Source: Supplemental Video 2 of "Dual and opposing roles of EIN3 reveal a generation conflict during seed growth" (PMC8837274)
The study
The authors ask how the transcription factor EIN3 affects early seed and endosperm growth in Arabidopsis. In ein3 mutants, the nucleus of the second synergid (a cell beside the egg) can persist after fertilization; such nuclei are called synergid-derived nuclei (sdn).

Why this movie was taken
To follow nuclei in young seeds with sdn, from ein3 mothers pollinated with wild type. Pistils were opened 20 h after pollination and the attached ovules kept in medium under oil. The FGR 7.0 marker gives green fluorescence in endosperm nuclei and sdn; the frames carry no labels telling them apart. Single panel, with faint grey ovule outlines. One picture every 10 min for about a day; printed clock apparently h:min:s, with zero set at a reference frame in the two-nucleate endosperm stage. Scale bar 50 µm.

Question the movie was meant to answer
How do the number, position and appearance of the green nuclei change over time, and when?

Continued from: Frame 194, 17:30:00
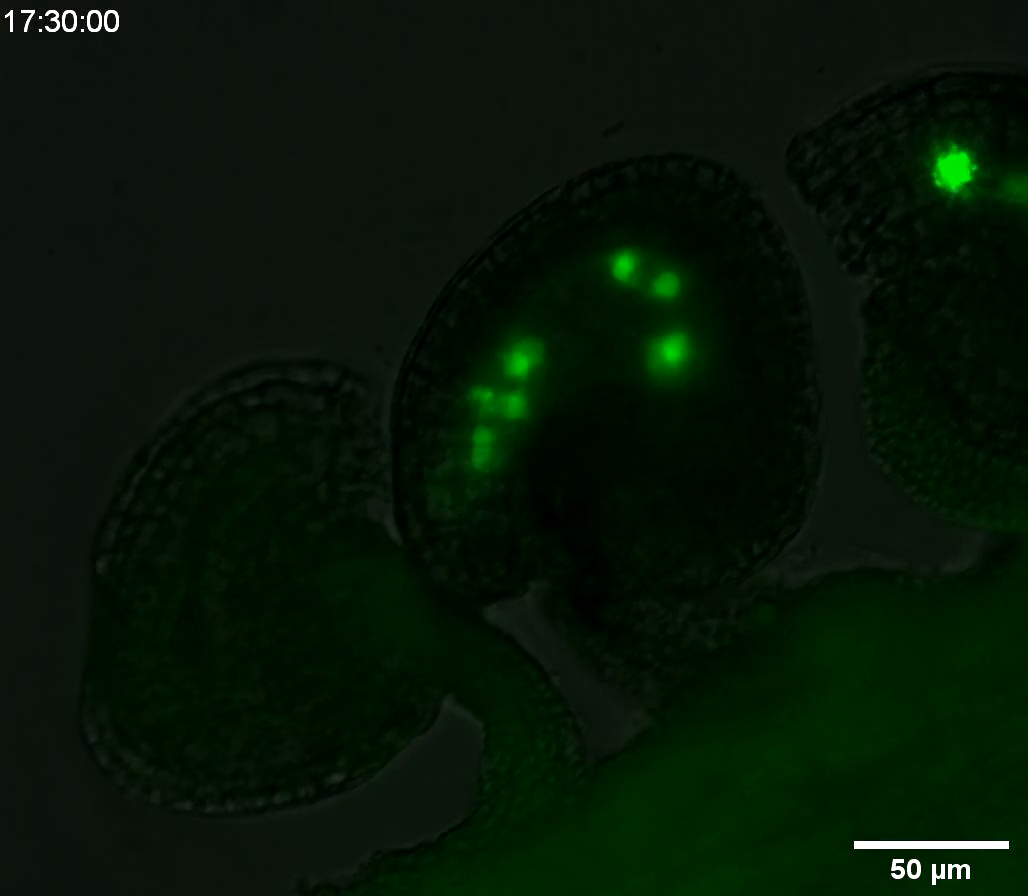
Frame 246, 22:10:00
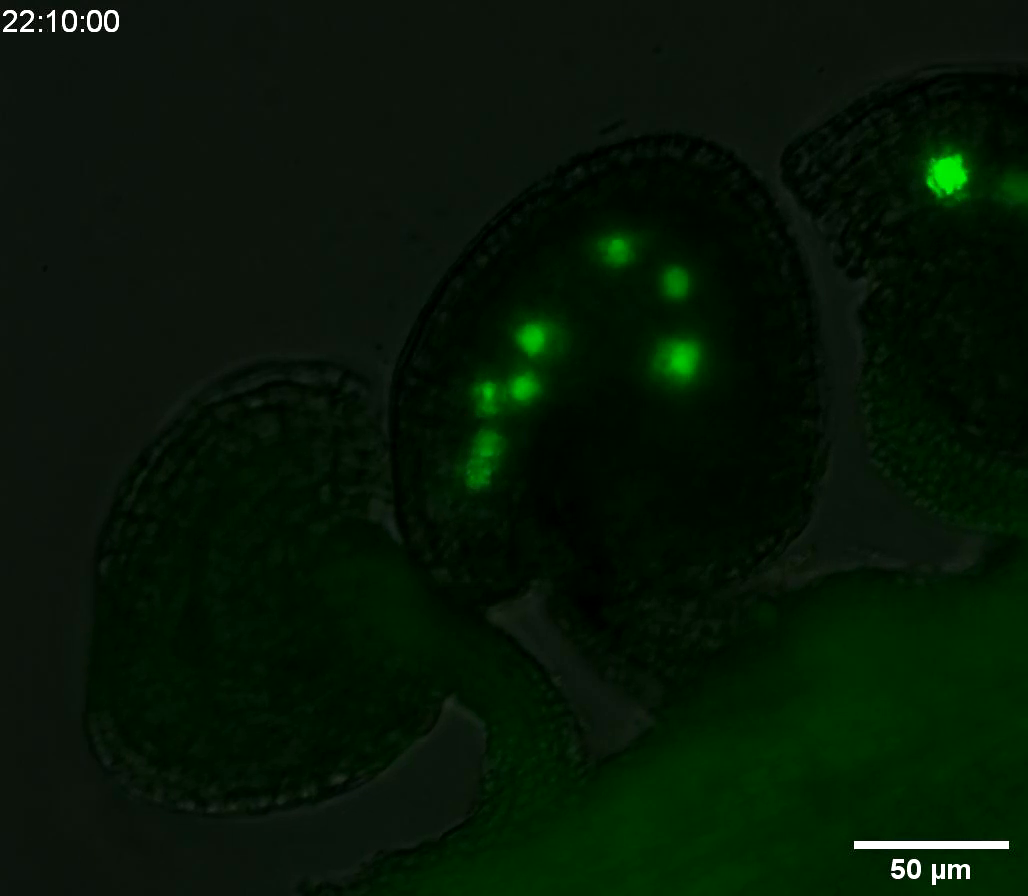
The endosperm has settled into another interphase and is spacing out its daughter nuclei, without adding a resolved nucleus since 17:30. The outer far sisters have moved from about 15 to 22 µm apart and the lower micropylar pair from 9 to 11 µm, while the seed has lengthened by roughly 7 µm. Expansion of the embryo sac probably contributes, along with the microtubule arrays that space nuclei in other syncytia. The inner far nucleus and upper micropylar nucleus still have dim companion lobes, so eight nuclei remain likely but only six are resolved.

The probable sdn has neither rounded up into one body nor faded. Its two lobes have drawn from about 6 to 8 µm apart but still touch, which strengthens the case for division into two adjacent nuclei; a single misshapen or incompletely divided nucleus remains possible. Brief mottling at 21:30 affected nuclei in both seeds and then reversed, so focus is the likely cause and raggedness alone is weak evidence of abnormal chromatin.

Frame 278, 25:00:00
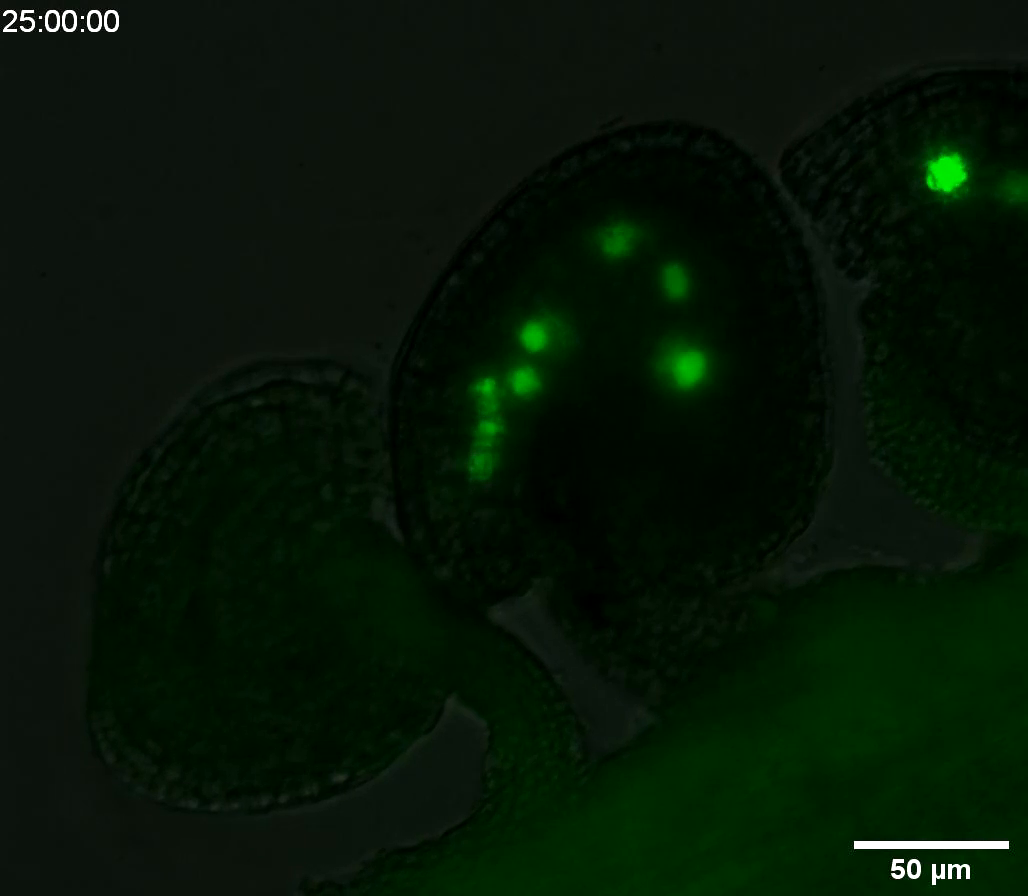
The endosperm remains in the interphase that began by 17:30, now at least 7.5 hours long. None of its nuclei shows the diffuse FGR 7.0 signal that marked the last mitosis, and no new nucleus has resolved, so eight remains an inference. Nuclear spacing continues only slightly, mainly at the far end, where the brightest inner nucleus has moved from about 25 to 27 µm from its nearest neighbour. The lower micropylar pair stays about 11 to 12 µm apart. The seed has lengthened by about 3 µm, so growth alone could account for this.

The probable sdn is drawing out further. Its upper lobe has shifted toward the endosperm while the lower lags, leaving their centres about 11 µm apart, similar to the endosperm pair. They held this separation from about 23:30 onward, which favours two daughters that may share the syncytium's spacing forces. Faint signal still joins them, so an incomplete division or stretched nucleus remains possible. After a day, the sdn clearly persists; shared cytoplasm is probable but unproven.

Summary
In an Arabidopsis seed, the endosperm starts as a syncytium: nuclei divide in shared cytoplasm without walls, so cell-cycle signals can spread between them. The central seed's endosperm had two interphase nuclei from 00:20 to 01:30. At 01:40 FGR 7.0 dispersed through the syncytium, marking mitosis, and it regathered from about 02:20 to 03:20, giving four nuclei, all clearly resolved by 09:40. After about 12 hours of interphase a second mitosis followed in two steps: the far nuclei had dispersed at 15:20, the micropylar ones by 15:30, and daughters re-formed from 16:40 at the far end and around 17:00–17:10 at the micropylar end. Eight nuclei are likely afterwards, though only six were resolved, and they spread apart without another visible division to 25:00.

The micropylar body, probably the sdn, persisted all day. It lost its compact signal with the endosperm in both mitoses. After the first it returned as one ragged body; after the second it returned bilobed, and its lobes later separated to about 11 µm. The probable sdn therefore seems to follow the endosperm's mitotic cycle. The neighbouring ovule, without bright nuclei, hardly grew, fitting its being unfertilized.

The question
The movie answers this largely. Endosperm number and appearance are clear at the early stages: two compact nuclei to 01:30, a diffuse phase of about 70 minutes, four nuclei, then a second diffuse phase of about 80–90 minutes from 15:20–15:30. The final count remains uncertain because nuclei overlap in depth.

The probable sdn was small and ragged, single between its two dispersals and bilobed from 17:10. By 25:00, three similarly mottled bodies form a micropylar chain, so the uppermost, which I assigned to the endosperm, could instead derive from the sdn. Without an identity label, neither its lineage nor cytoplasmic fusion is settled. In Video 1, a seed with no third micropylar body shows the same two diffuse phases, starting at about 01:10 and 16:00, with a four-nucleate interphase of about 13 hours. The long interphase is therefore not peculiar to the seed with an sdn, but one seed of each kind cannot show whether the sdn changes division rate or growth.

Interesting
First, the probable sdn dispersed at both mitoses but looked doubled only after the second. In the second it stayed compact while the far nuclei had already dispersed, then went with its micropylar neighbours, which points to local cues in shared or connected cytoplasm. In the first it may have opened its envelope without separating its chromatin, perhaps because its DNA was not fully replicated. The shared timing is clear; the explanation is a guess. A synergid-specific histone label, a membrane marker and an S-phase reporter, imaged in depth, would test it.

Second, the central seed lengthened by about 30 µm, roughly a quarter, but widened by only about 10 µm, with just two nuclear divisions. Expansion may rely on vacuole growth and turgor, with the seed coat directing it lengthwise. The growth is fairly certain, though tilt may contribute; its cause is a guess. Vacuole and microtubule markers, plus osmotic treatment, would help.

Third, the bright nucleus in the partly visible seed never visibly divided or dispersed at any time point, including during both of the central seed's mitoses. It could be cell-cycle arrested, endoreduplicating or an unfertilized central-cell nucleus. Persistence is clear, but daughters hidden in depth are possible; DNA-content measurement and paternal markers could distinguish these.

